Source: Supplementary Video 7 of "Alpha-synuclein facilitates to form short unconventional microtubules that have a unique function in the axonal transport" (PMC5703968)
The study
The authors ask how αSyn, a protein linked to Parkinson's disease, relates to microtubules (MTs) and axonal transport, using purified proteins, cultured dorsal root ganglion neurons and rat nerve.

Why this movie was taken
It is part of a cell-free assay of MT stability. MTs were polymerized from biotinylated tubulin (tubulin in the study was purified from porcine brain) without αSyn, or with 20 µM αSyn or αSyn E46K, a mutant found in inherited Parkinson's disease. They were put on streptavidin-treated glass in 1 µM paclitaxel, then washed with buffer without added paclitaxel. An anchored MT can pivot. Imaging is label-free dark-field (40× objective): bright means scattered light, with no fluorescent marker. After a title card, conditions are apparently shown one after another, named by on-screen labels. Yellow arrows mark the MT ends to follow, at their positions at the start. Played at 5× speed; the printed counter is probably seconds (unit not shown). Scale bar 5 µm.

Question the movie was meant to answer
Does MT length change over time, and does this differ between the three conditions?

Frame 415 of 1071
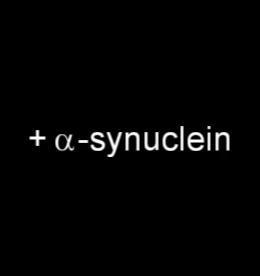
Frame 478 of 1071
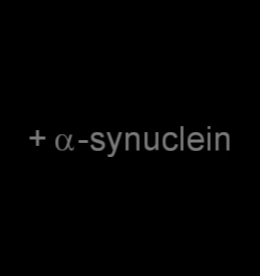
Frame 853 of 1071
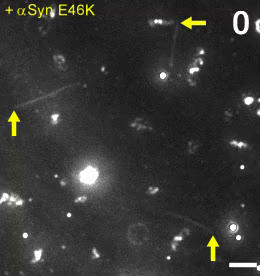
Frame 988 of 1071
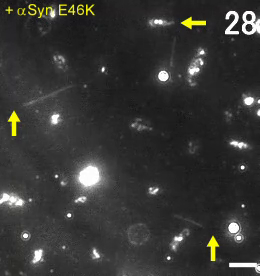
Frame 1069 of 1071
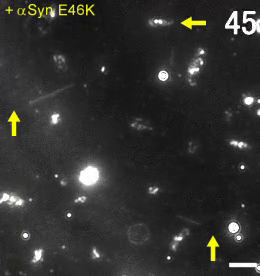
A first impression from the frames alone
E46K microtubules shorten in spurts and stalls, although control ends pass the same kind of anchors without long pauses. Seen: the E46K arrowed ends alternate between spurts, near 0.2 µm per count in the earlier readings, and stalls. The longest one's end stalls at about counts 19 to 28. The middle one's end loses length from 19 to 26 and then nearly stops until 45. The four ends of the two arrowed control microtubules show no comparable long stall, though their anchoring was nominally the same. Inference: if single biotin-streptavidin links were enough to stop an end, control ends should stall too, so the contrast makes anchors a weaker explanation than the earlier notes allowed. Scattered resistant stretches in an otherwise ordinary lattice (bound E46K, retained paclitaxel or lattice built differently) fit better. Anchor density could still differ between chambers, and there are only three E46K polymers.

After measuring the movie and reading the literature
Microtubule ends pause with mutant synuclein, and without
Two of three marked microtubule ends made with the Parkinson's-linked synuclein mutant nearly stop shrinking for about 12 seconds, but two of four control ends are also uneven once their faster speed is allowed for, so the pauses do not show that mutant protein is the cause.

When paclitaxel is washed away, microtubules held on glass lose tubulin from their ends. The first reader saw ends made with the synuclein mutant E46K shrink in spurts and stalls, unlike control ends, and inferred resistant stretches in the lattice rather than attachment points. The tests that would decide the cause (many fields, speed-matched controls, varied biotin, labelled E46K) cannot be run from these files.

The stalls are real in two of three arrowed ends. I straightened each microtubule into a kymograph and timed the loss of every position. The long end nearly halts from about count 18 to 30, the middle one from 28 to 40. Losing 0.4 µm took up to 12.3 and 13.5 counts, beyond anything in 300 simulated constant-speed ends, under five settings. The short end does not stall. A poorer template did not reach significance. Frames are not frozen and the field does not drift.

The contrast with control is weaker than it looks. No control end of four stops that long: their longest dwells are 2.5 to 4.4 counts. But they shrink two to four times faster. Two of four reject constant speed, as do two of four E46K ends, and relative to mean speed the ranges overlap, 1.5-3.5 and 1.6-3.2. This scaling would hide pauses of fixed duration, so it does not exclude a difference. Video 6, apparently without synuclein, helps: at 49-143 nm per count, three of three ends reject constant speed before a halo crosses, and another end stays put for about 70 counts. These are partly gradual slowing, less sharp than the middle E46K stall.

The paper adds a reason. Its control velocities centre near 50 nm/s. If counts are seconds, these E46K ends are within the control range and this movie's controls are in the extreme tail. Its Supplementary Fig S2 shows little or no E46K bound to tubulin or microtubules, and samples were diluted and washed. Its E46K velocity panel was missing from the image I had; the passages read mention no pauses.

Pauses in partly stabilised microtubules are known: interruptions averaging 7.8 s at 40% GMPCPP (PMC7423891) and slower shortening through islands (PMC3260198).

My reading, inferred: ordinary uneven shrinkage from retained drug, surface contact or lattice defects, not separable here. Two Video 6 ends leave residue at a bright spot, so surface contact stays a fair candidate. With three E46K and two control microtubules, one field each, an effect of the mutant is unproven, not excluded.

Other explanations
The first three are local causes and can overlap with the best explanation.
1. Local surface links (biotin-streptavidin or sticking), about 35% as the cause of these two stalls. For: in Video 6 two retreating ends pass bright spots and leave faint residues at 7.4 and 8.5 µm; the middle E46K end stops beside the step from its dim to its bright part. Against: brightness does not predict dwell consistently (rank correlation 0.18, 0.9, 0.8, 0.28 in E46K; -0.88 to -0.05 in control; 4-17 points each). The first reader's argument against anchors is weakened, because ends in the apparent control film also slow or stay put.
2. Retained paclitaxel or lattice patches, about 35%. For: stabilised stretches interrupt shrinkage in other systems (PMC7423891, PMC3260198). Against: nothing label-free shows them here.
3. E46K bound to or built into the lattice, about 5%. For: E46K was present during assembly; only E46K ends stall beyond 10 counts in this movie. Against: Fig S2, 200-fold dilution and washes, loss of tubulin-induced folding (PMC5024109), uneven ends without it. A faint trace in the E46K pellet lane means zero binding is not shown.
4. Codec freeze, drift or focus, under 5%.
5. Dim outer part out of focus, or overlapping polymers ending at the step, about 15%, middle microtubule only.

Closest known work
PMC7423891 (Bollinger 2020; passages opened), the nearest: surface-held microtubules temporarily stop shrinking ("interruptions"), 0.6 per µm and 7.8 s on average at 40% GMPCPP. Same: pauses of similar length in partly stabilised polymer. Differs: slowly hydrolysed GTP analogue, kinesin surface, no synuclein. What is left as new: only that 2 of 3 arrowed ends in one E46K field show such pauses after paclitaxel washout.
PMC3260198 (Tropini 2012; passages opened): shortening slows from 0.49 to 0.16 µm/s inside GMPCPP-containing islands. Same: local lattice sets local speed. Differs: engineered islands, rescues.
PMC5024109 (2016; passages opened): wild-type synuclein raises growth rate and catastrophe frequency; E46K almost loses tubulin-induced folding. Same protein; no pauses of single E46K ends in the passages read.
PMC3921467 (search excerpt only, not opened): extra seams change shrinkage, and a rigor-kinesin surface stabilises GDP microtubules.

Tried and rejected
Codec freezing at stalled ends: rejected. Drift: rejected. First end-fit locked onto background and crashed, discarded. A template from frames 5-25 missed the already lost tip and widened the null (main-movie rows; p=0.15-0.2, against the stalls); replaced by loss times with a constant-speed null, then varied over five settings. Brightness as predictor of dwell: no consistent relation. For Video 6, the template tracker failed on the Left microtubule, so a half-maximum crossing was used; Top was scored only before the halo. Wild-type synuclein ends moved only 24-30 nm/count, too little to score pauses; template tracking there gave no slow 10-count stretch beyond the null (p 0.33, 0.39). Searches found no paper on pauses of single E46K microtubule ends.

